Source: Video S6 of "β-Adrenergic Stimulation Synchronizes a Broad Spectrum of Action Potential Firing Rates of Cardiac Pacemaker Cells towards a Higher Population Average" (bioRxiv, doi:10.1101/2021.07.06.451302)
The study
The authors enzymatically isolate single sinoatrial node (heart pacemaker) cells from male Hartley guinea pigs and measure how spontaneously beating cells, whatever their basal rate, respond to β-adrenergic receptor stimulation.

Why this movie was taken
Each cell was recorded twice, before stimulation and about 5 min after the start of 1 µM isoproterenol, a β-adrenergic agonist. This is the recording during stimulation; Video S5 is the control recording. The cell is loaded with the calcium indicator Fluo-4 (greyscale here, brighter when cytosolic calcium rises). Whole-cell rises in fluorescence report action potentials, and the time between them is taken as the cycle length; small local signals within a cell are called local calcium releases. Measured cells were spindle-shaped; cells may contract. Single panel, camera imaging, x63 oil objective, 35°C, 100 frames per second, 3.67 s in total. No clock or scale bar is visible in the frames shown. The paper does not identify the round bright bodies or the very bright area at lower right.

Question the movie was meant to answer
What calcium signals does this cell generate during β-adrenergic stimulation, and what is their timing?

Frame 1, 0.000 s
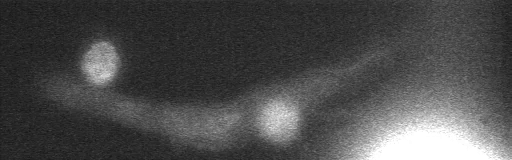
The spindle-shaped cell is a single guinea-pig pacemaker cell, broad in its middle and drawn out into a thin process at one end, and it has no neighbours it must follow, so any rhythm will be its own. In sinoatrial cells generally, the membrane drifts toward threshold between beats through the funny current, L- and T-type calcium currents and sodium–calcium exchange. Ryanodine receptors in the sarcoplasmic reticulum add local calcium releases, which the exchanger converts into inward current. The action potential then opens L-type channels and triggers release throughout the cell, after which SERCA and the exchanger clear the calcium. Isoproterenol, already on for about 5 min, should raise cAMP and PKA activity; in guinea-pig sinoatrial cells it shortened the mean cycle from 0.49 to 0.30 s [PMC5612473]. This cell was already fast without the drug: in the control recording it fired every 0.29 s or so. It is the authors' example of the unusual response, a longer cycle.

At this instant Fluo-4 is low along the whole cell, slightly stronger in the thick middle, where more dye lies in the light path. I see no local release distinguishable from noise. One frame cannot say whether the cytosol is at its diastolic level or still clearing an earlier beat. The two bright round bodies are unidentified, perhaps rounded cells or debris, and their brightness is not evidence of this cell's firing.

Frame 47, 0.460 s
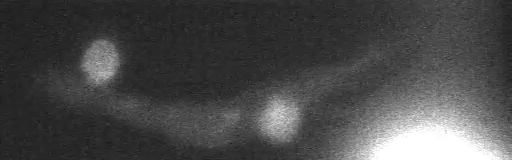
The cell is probably clearing the last calcium of a beat that fired before the recording began. Fluo-4 falls along the whole spindle, but not all of this is calcium: the step between about 0.10 and 0.20 s, roughly 15–20%, also appears in the round body on the arm, so it is probably an optical change. After 0.2 s that body is steady while the arm and broad middle lose about another 15% by 0.46 s. This slower fall belongs to the cell, as expected while SERCA refills the sarcoplasmic reticulum and sodium–calcium exchange exports the rest.

I see no new whole-cell rise, so the cell goes at least 0.46 s without an action potential, already longer than the 0.29 s cycle it kept before isoproterenol. A flicker near the arm's far end at about 0.42 s is too faint to call a release with confidence. A small brighter patch persists in the broad middle, near the round body; because it does not come and go, it is more likely uneven dye or a dye-holding compartment than a local release. Diastolic depolarisation is presumably under way, but calcium imaging cannot show it directly.

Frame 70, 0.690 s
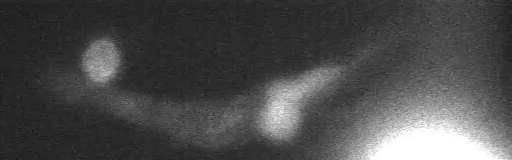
The cell is now producing local calcium releases in the gap between beats. The first appears by 0.61 s at the edge of the arm opposite the thin process. By 0.65 s it is larger and has shifted slightly toward that end, and by 0.69 s it has largely faded. A much bigger release then fills the base of the thin process, beside the round body, rising mostly within the last 40 ms. The broad middle stays dim, so this is not a whole-cell transient: an action potential would raise calcium along the whole membrane almost at once.

Two separated sites firing in turn suggests independent ryanodine receptor clusters in a refilled sarcoplasmic reticulum, with calcium-induced release recruiting neighbours at the second site. Isoproterenol probably favours this through PKA, by increasing SERCA pumping and calcium entry. The exchanger should turn each release into inward current, pushing the membrane toward threshold, but no action potential is visible yet, at least 0.69 s into the recording.

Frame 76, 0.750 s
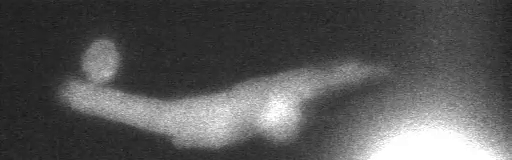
The cell fires an action potential. Between 0.69 and 0.70 s, Fluo-4 rises along the whole spindle, including both ends, and peaks around 0.71–0.72 s. A calcium wave spreading from the release at the process base, typically about 100 µm/s, would advance only about a micrometre in that time, so the membrane must have carried the signal, opening L-type channels that trigger ryanodine receptors everywhere. The neighbouring round body on the arm does not brighten, which excludes a lamp change.

The local release came just before this rise, so exchanger current from it probably helped the membrane reach threshold, though timing alone does not prove that. The brightest spot lies where cell and second round body overlap, so it need not mark the highest calcium.

Calcium then activates the myofilaments: the thin process swings down and the opposite end draws in, continuing as Fluo-4 begins to fall by 0.74–0.75 s, consistent with SERCA reuptake. If the previous beat preceded the recording, this cycle lasted at least 0.7 s.

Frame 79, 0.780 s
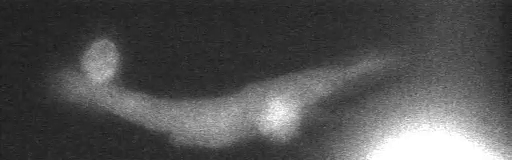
The cell begins to relax as it clears the calcium of this beat. Fluo-4 drops along the whole spindle with each frame, and the broad middle dims clearly although its outline hardly changes, so this is mostly falling calcium rather than thinning of the cell. The neighbouring round body on the arm stays about as bright, which argues against bleaching or a lamp change.

The myofilaments start to let go soon after: from about 0.76–0.77 s the opposite end extends outward again, and by 0.78 s the thin process has swung back up and straightened. That end also blurs, probably because it leaves the focal plane, so its extra dimming is not evidence of faster local clearance.

Half of the transient is gone about 60 ms after the peak. In other heart cells PKA hastens this step by phosphorylating phospholamban, which frees SERCA, and troponin I. Here the fall is no evidence of that, because the same cell took 60–70 ms before isoproterenol. I see no local releases during the decay, perhaps because the ryanodine receptors are still refractory and the store is refilling.

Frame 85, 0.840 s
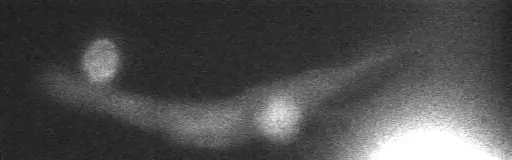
The cell keeps lowering its calcium and finishes lengthening. Fluo-4 fades gradually along the arm, the broad middle and the thin process together, with no front moving through the cell, as expected if SERCA and sodium–calcium exchange are working throughout it. The round body on the arm holds its brightness, so bleaching still cannot explain the fall. The second round body also stays bright and now stands out from the dimmer cytosol beside it, supporting the view that most of its signal is not this cell's transient.

The arm's end reaches further outward until about 0.82 s and then changes little; the last of the shortening comes off more slowly than the first, as calcium leaves troponin.

About 0.12 s after the peak, roughly a fifth of the transient remains, so the cytosol is not yet at its diastolic level. I see no local releases above the noise, consistent with a store still refilling or ryanodine receptors not yet recovered. The exchanger, while exporting calcium, is probably already carrying inward current.

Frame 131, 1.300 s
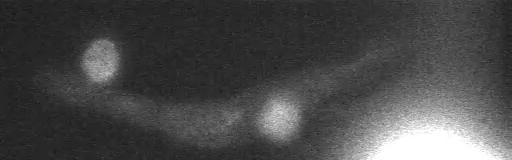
The cell is in the long, slow part of diastole, still lowering its calcium almost 0.6 s after the peak. Fluo-4 declines gradually along the arm, broad middle and process, while both round bodies hold their brightness, so bleaching is an unlikely cause. The fast early fall has given way to a slower tail, probably as SERCA and the exchanger work against a shrinking cytosolic load.

The cell also makes a small local release at the process base, beside the second round body, from about 1.10 to 1.14 s, 0.40 s after the upstroke. It is weak, stays confined and brings no beat. Some ryanodine receptors have therefore recovered by then, but too few neighbours join in, perhaps because the store is only partly refilled. A fainter flicker near the arm's far end at about 1.24 s is doubtful.

The small patch in the broad middle stands out again because the cytosol around it dims. It stays in the place seen before the beat, which supports a dye-holding compartment, perhaps the nucleus or organelles. No action potential follows by 1.30 s, while the membrane presumably drifts toward threshold unseen by Fluo-4.

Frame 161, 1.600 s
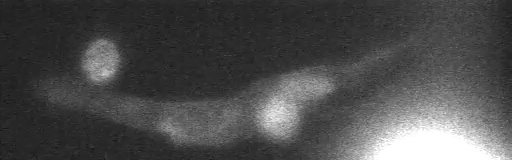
The cell seems caught at the start of its second action potential, after two local releases. Fluo-4 keeps sinking along the whole spindle to about 1.53 s. At 1.54–1.55 s calcium rises at the process base beside the second round body and moves outward along the process, covering about a tenth of the cell's length in 40 ms. Almost together, at 1.55–1.56 s, a second site in the broad middle's edge releases and spreads toward the arm. By 1.60 s the arm, middle and process have all brightened moderately as well. The body on the arm stays about as bright, so the rise belongs to this cell.

Both sites start about 50 ms before the general rise, long enough for exchanger current from them to feed late diastole. The process base also released before the first beat, so it is probably an excitable cluster of ryanodine receptors with a well-loaded store. The myofilaments have not visibly shortened the cell, as expected when calcium has only just risen.

If this is the upstroke, the cycle lasted about 0.9 s, roughly three times the 0.29 s the same cell kept before isoproterenol.

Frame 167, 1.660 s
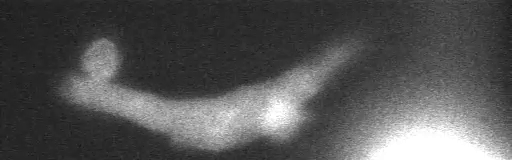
The cell completes its second action potential, confirming the upstroke suggested at 1.60 s. Fluo-4 jumps along the arm, broad middle and thin process together by 1.61 s and peaks around 1.62–1.63 s. The local releases at the process base and the middle's edge merge into this rise, as expected once L-type channels trigger ryanodine receptors throughout the cell. The base released just ahead of both beats, so it probably contributes repeatedly to late diastole, though two beats do not prove it drives them.

Contraction lags calcium: both ends start drawing in by 1.61 s, shorten most up to about 1.64 s, and the arm's end creeps inward to 1.66 s while Fluo-4 already falls, reflecting the delay of troponin and crossbridges. The round body on the arm stays about as bright.

From upstroke to upstroke the cycle is about 0.91 s, roughly 66 beats per minute, against about 206 per minute in the control recording of this cell. It is beating more slowly, not faster, under isoproterenol. The broad middle's patch brightens with the beat, so it holds calcium-responsive dye, possibly the nucleus.

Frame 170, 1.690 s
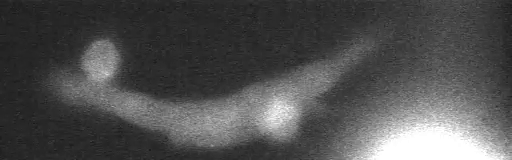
The cell is relaxing from its second beat while it removes the calcium. Fluo-4 falls in step along the arm, broad middle and thin process with no travelling front, as expected if SERCA and sodium–calcium exchange work throughout the cell. The round body on the arm keeps its brightness, so the fall is not bleaching.

Mechanical release follows: the arm's end barely moves until 1.67 s, then reaches outward by 1.69 s as the process lengthens too. That is about 50 ms after the calcium peak, much as in the first beat. Such repeatable timing suggests a similar balance of calcium removal and crossbridge detachment in each cycle. The early decay is about as fast as in the control recording, so faster calcium removal under PKA is not evident in this cell.

The patch in the broad middle fades at least as fast as the cytosol around it. This weakens my suggestion of a nucleus, where calcium usually lingers; local thickening during contraction may have added to its brightness. I see no local release during this decay.

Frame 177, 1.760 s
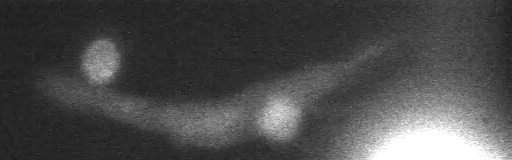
The cell has nearly finished lengthening while it is still lowering its calcium. Fluo-4 keeps falling along the arm, broad middle and thin process together, with no travelling front, as SERCA and sodium–calcium exchange probably share the work throughout the cell. The round body on the arm stays bright. The second body loses some brightness at its hottest part and stands out more as the cytosol beside it dims, so some of that earlier glow came from the beating cell.

The arm's end reaches outward until about 1.71 s, some 80–90 ms after the calcium peak, then changes little, although Fluo-4 clearly drops further up to 1.76 s. The myofilaments therefore seem to disengage before calcium reaches its diastolic level, probably because it has fallen below what troponin needs to sustain force. PKA phosphorylation of troponin I would raise that requirement, but this is not tested here.

I see no local release during this decay, matching the first beat; the store is presumably refilling as ryanodine receptors recover.

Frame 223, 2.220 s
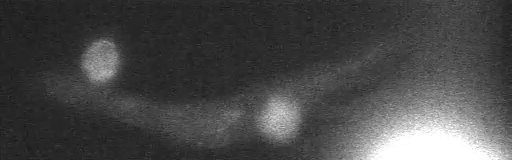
The cell is passing through its second diastole and makes one local release that does not lead to a beat. Fluo-4 falls along the arm, broad middle and thin process, steeply at first and only slightly by 2.14–2.22 s, so the slow tail seen after the first beat repeats as SERCA and the exchanger remove the last of the load.

At 1.94–1.95 s, about 0.34 s after the upstroke, calcium rises in the arm just beside the round body. It brightens by about half at its centre, shifts slightly toward the arm's end and fades by about 2.00 s, while the body itself stays steady. Like the small release at the process base in the previous cycle, it comes early and fails to recruit enough ryanodine receptors, or exchanger current, for a beat. The delay is already longer than a whole control cycle of this cell.

Both ends stay extended, as expected with the myofilaments off. The patch in the broad middle stands out again in the same place as its surroundings dim, which fits retained dye or a slowly clearing compartment. About 0.6 s after the upstroke the membrane has not fired; if the last cycle repeats, the next action potential is due near 2.5 s.

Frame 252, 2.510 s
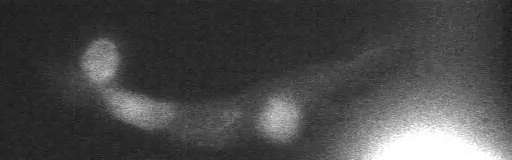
The cell ends its second diastole with a large local calcium release in the arm. Fluo-4 stays low and nearly steady along the spindle to 2.46 s. At 2.47–2.48 s a small spot lights near the round body, then widens both ways each frame, until by 2.51 s calcium is strongly raised across the arm's full width, from beside the round body to the edge of the broad middle. The broad middle and thin process stay dim, so this is not yet an action potential. Growth from one spot over about 40 ms is what calcium-induced release would give, each ryanodine receptor cluster recruiting its neighbours.

The process base, which released ahead of both earlier beats, is quiet here, so the leading site is not fixed. This part of the arm lies close to the site that released alone earlier in the same diastole, so its local store has evidently recovered. The arm's tip dims, probably because it leaves focus; local contraction may be tilting it, but no shortening is clear.

The release begins about 0.87 s after the last upstroke, when the next beat is due. Sodium–calcium exchange should turn it into inward current, but whether that triggers the beat is not yet visible.

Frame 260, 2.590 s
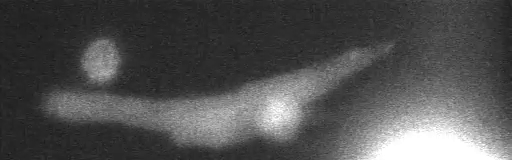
The cell fires its third action potential, the beat that the arm's release preceded. Between 2.51 and 2.52 s Fluo-4 rises in the broad middle, the process and the arm's end alike, far too fast for a calcium wave to have crossed the cell. L-type channels opening along the membrane must therefore have triggered ryanodine receptors throughout. Calcium is highest around 2.53–2.54 s and falls clearly by 2.58 s, while the round body near the arm stays steady.

The upstroke comes about 0.91 s after the second, matching the earlier interval, although a different site led this time. Pacemaker timing may therefore not depend on one release site; shared membrane drift and store refilling probably set it. Both intervals are about three times this cell's control cycle.

The arm swings clear of the round body by 2.54 s, bends furthest near 2.56–2.57 s, then returns as the process lengthens. It did not bend this way in the first two beats; the arm's head start in calcium may have made its myofilaments pull unevenly along the cell.

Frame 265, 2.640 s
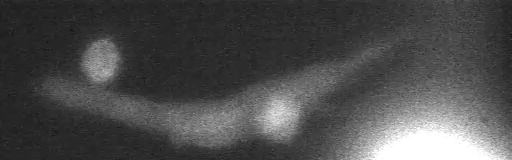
The cell relaxes from its third beat as it clears the calcium. Fluo-4 falls frame by frame along the arm, broad middle and thin process together, with no travelling front, again fitting SERCA and sodium–calcium exchange working throughout the cell. The round body near the arm keeps its brightness, so bleaching is not the cause. The arm, which released calcium before this beat, dims along with the rest; its end looks faintest partly because it blurs out of focus.

The arm's end moves outward and back toward the round body mostly by 2.61 s, and the process lengthens until about 2.62 s, while Fluo-4 continues to fall to 2.64 s. Lengthening thus largely ends 80–90 ms after the calcium peak, as in the second beat. The myofilaments seem to disengage on a similar schedule whichever site released first, presumably because the action potential resets calcium cell-wide. I see no new local release, consistent with ryanodine receptors and the store still recovering.

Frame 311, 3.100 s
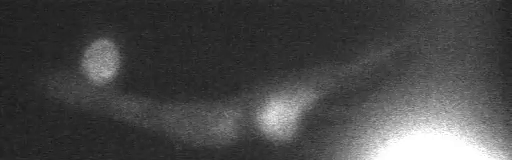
The cell is releasing calcium locally at two or more places in mid-diastole. Fluo-4 first falls throughout the spindle, fast and then slowly. From about 2.92 s, 0.40 s after the upstroke, a patch flares in the broad middle on its arm side. It crosses part of the middle toward the process, then fades by about 3.00 s without reaching the rest of the cell. As with the early releases of the two previous cycles, it failed to recruit enough neighbouring ryanodine receptors, or exchanger current, to trigger a beat.

At 3.06–3.07 s, 0.55 s after the upstroke, a larger release begins at the process base beside the second round body, a site active before the first two beats, and by 3.10 s it extends outward along the process. A smaller spot also lights at about 3.08 s in the broad middle, next to the retained patch. The arm and most of the middle stay dim, so this is not an action potential. Ryanodine receptors at the base are therefore excitable again well before 0.9 s, perhaps helped by PKA-driven store refilling.

If the base release brings the membrane to threshold, this cycle will be much shorter than 0.91 s; otherwise the beat is due near 3.43 s.

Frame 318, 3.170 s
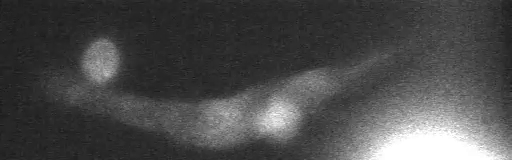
The cell's release at the process base spreads as a local calcium wave, and a fourth action potential seems to be starting. From 3.10 to 3.14 s the bright zone moves outward from the base along the process, fading behind its front. From about 3.10–3.11 s calcium also rises on the other side of the second round body, then forms a patch in the broad middle that widens toward the arm by 3.16 s. The wave thus runs both ways from the base, covering about a tenth of the cell's length in 40 ms on the process side. This fits calcium from one ryanodine receptor cluster triggering the next, with the spot seen in the middle at 3.08 s perhaps adding to it.

At 3.17 s the arm, including its far end, brightens together with the middle and process, while the round body on the arm stays steady. That points to a membrane-driven rise, probably helped by exchanger current from the wave.

If so, this cycle lasted only about 0.65 s, which weakens my suggestion that timing is largely independent of release: early, spreading release may have shortened it.

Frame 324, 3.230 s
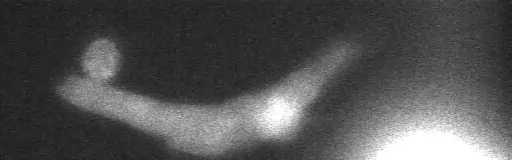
The cell completes its fourth action potential, confirming the upstroke suspected at 3.17 s. By 3.18 s Fluo-4 has risen strongly along the arm, broad middle and process together, overtaking the patchy release of the local wave, as expected once L-type channels open along the membrane and trigger ryanodine receptors everywhere. Calcium is highest around 3.19–3.20 s and falls by 3.23 s, while the round body on the arm stays about as bright.

The myofilaments again lag: the process shortens and tilts and the arm's end draws in until about 3.21 s, and both stay drawn in to 3.23 s as calcium declines.

This cycle lasted about 0.66 s (roughly 91 beats per minute), against 0.91 s for the two before. Its spreading release came earlier than the releases that led those beats, so exchanger current from it probably brought threshold forward. One such beat cannot exclude ordinary variation in membrane drift. Even this short cycle is more than twice the 0.29 s the cell kept before isoproterenol, when successive cycles differed by only a few hundredths of a second.

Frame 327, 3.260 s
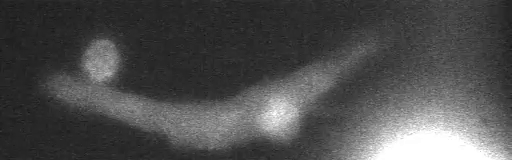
The cell relaxes from its fourth beat while calcium is still falling. Fluo-4 drops steadily along the arm, broad middle and thin process together, with no travelling front, so SERCA and sodium–calcium exchange are again probably clearing calcium throughout the cell. The round body on the arm stays about as bright, which argues against bleaching. The second body's hottest part dims, as before, because some of its glow comes from the cell it overlaps.

The myofilaments begin to release by 3.24 s, about 40–50 ms after the calcium peak. The process lengthens outward and the arm's end extends, moving most from 3.24 to 3.26 s, and neither has clearly stopped. The arm's end also leaves focus, so its extra dimming is not local clearance.

This onset resembles the earlier beats, so the short preceding cycle and the local wave did not noticeably delay relaxation. That suggests the wave affected when the cell fired more than how it recovered. I see no new local release.

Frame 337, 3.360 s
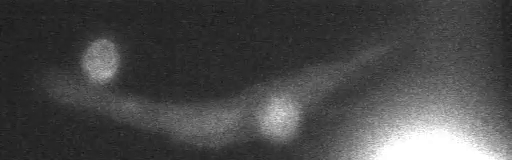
The cell finishes relaxing from its fourth beat and moves into early diastole, with Fluo-4 still falling. The arm, broad middle and thin process dim together, with no travelling front, fitting SERCA and sodium–calcium exchange lowering calcium throughout the cell. The round body on the arm stays bright, so bleaching cannot explain this.

The process lengthens and the arm's end extends mainly until 3.28–3.29 s, then both change little, although Fluo-4 drops clearly for another 70 ms. Lengthening thus ends about 80–100 ms after the calcium peak, close to the earlier beats, with the myofilaments again disengaging before calcium is fully cleared.

The process base, which released the wave, dims along with its surroundings and shows no new release, so its ryanodine receptors are probably refractory and its store refilling. Even if the short 0.66 s cycle repeats, the next upstroke would come near 3.83 s, after the recording ends.

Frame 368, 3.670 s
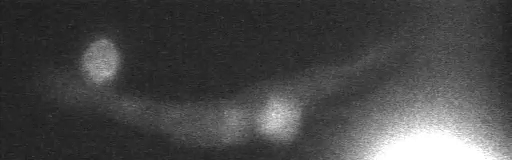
The cell ends the recording with another local calcium release, about 0.5 s after its fourth upstroke. Fluo-4 first sinks slowly along the arm, broad middle and process, the same diastolic tail as before, with no clear release to 3.62 s. From about 3.64 s calcium rises between the second round body and the broad middle, then spreads toward the arm, so that by 3.67 s a band has brightened across the width of the middle. The arm and thin process stay dim, so this is not an action potential. The band takes in the retained patch but reaches well beyond it, so ryanodine receptors there have probably opened and recruited neighbours.

This makes an early release in each of the four cycles that followed a recorded beat, 0.34–0.47 s after the upstroke. The store evidently regains some excitability at about that delay every time, yet in the three completed cycles the beat came 0.2–0.6 s later. Whether this release brings on a fifth beat lies beyond the recording. In all, the cell fired four times, at intervals of about 0.91, 0.91 and 0.66 s, each beat preceded by local release at varying sites. In control the same cell beat steadily every 0.29 s without local releases of this size between beats, so it is slower and more irregular under isoproterenol.

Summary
This single pacemaker cell makes its own rhythm. In sinoatrial cells generally, membrane currents and local sarcoplasmic reticulum release depolarise the membrane until an action potential opens L-type channels and triggers release everywhere; SERCA and sodium–calcium exchange then clear the calcium. Fluo-4 shows only the calcium side.

The cell starts with calcium still falling, probably after an unseen beat, although part of the first 0.2 s of fading is optical. It fires at about 0.70, 1.61, 2.52 and 3.18 s. Each whole-cell rise peaks within 10–30 ms and is half gone about 60 ms later, then falls slowly. The myofilaments shorten the cell after calcium rises, and lengthening largely ends 80–110 ms after the peak, before calcium is fully cleared.

Between beats, the cell releases calcium locally: in the arm (0.60 s) and process base (about 0.65 s); weakly at the base (1.10 s), then at the base and the middle's edge (1.54–1.56 s); in the arm (1.95 s, and over a larger stretch from 2.48 s); in the broad middle (2.92 s); and at the base (3.06 s), where a wave runs both ways before the fourth beat. A final release begins beside the middle at 3.64 s.

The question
The cell generates two calcium signals: whole-cell transients and local releases. Four transients give intervals of about 0.91, 0.91 and 0.66 s (mean 0.83 s, about 73 per minute). In the control recording, Video S5, the same cell fired every 0.27–0.31 s (mean 0.29 s, about 206 per minute). Under isoproterenol it is thus nearly three times slower and less regular, matching the authors' label of an unusual response; the usual one in guinea-pig cells is a shortening, on average from 0.49 to 0.30 s [PMC5612473].

Local release precedes all four upstrokes, by roughly 40–110 ms. Each of the four recorded cycles also has an early release 0.34–0.47 s after the upstroke (1.10, 1.95, 2.92, 3.64 s). The first three brought no beat by themselves; the outcome of the last is not recorded. Releases of this size were not found between control beats. The half-decay of the transient, 60 ms, is about the same as in control (60–70 ms), so faster calcium removal under PKA is not evident. Why the cell slowed is not shown.

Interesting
1. The leading release site changes: the process base before beats one and four, the base with the middle's edge before beat two, and the arm before beat three. Several regions may be able to lead, with the base favoured. I am fairly sure of the sites, less of their causal role. Faster confocal imaging with voltage recording over many beats would test it.

2. Early releases recur at 0.34–0.47 s, but the beat waits. Scattered early release may give too little exchanger current while partly emptying the store, or the membrane may simply be less excitable in this cell at this time. Confidence in the timing is good, in the cause low. Voltage recording, and ryanodine receptor block or exchanger block in such slowed cells, would separate these. A time-matched recording without isoproterenol would test whether the drug or rundown and light exposure slowed the cell.

3. The only short cycle contains a release that spreads as a wave from 0.55 s after the upstroke, whereas the release at 2.92 s in the same cycle crosses part of the middle and dies out. Exchanger current from the wave may have advanced threshold; spread may need more store loading or ryanodine receptor recovery, or may differ by site. Confidence is low to moderate, from one cycle. Correlating spread with cycle length over many beats, with a low-affinity indicator for store calcium, would test it.

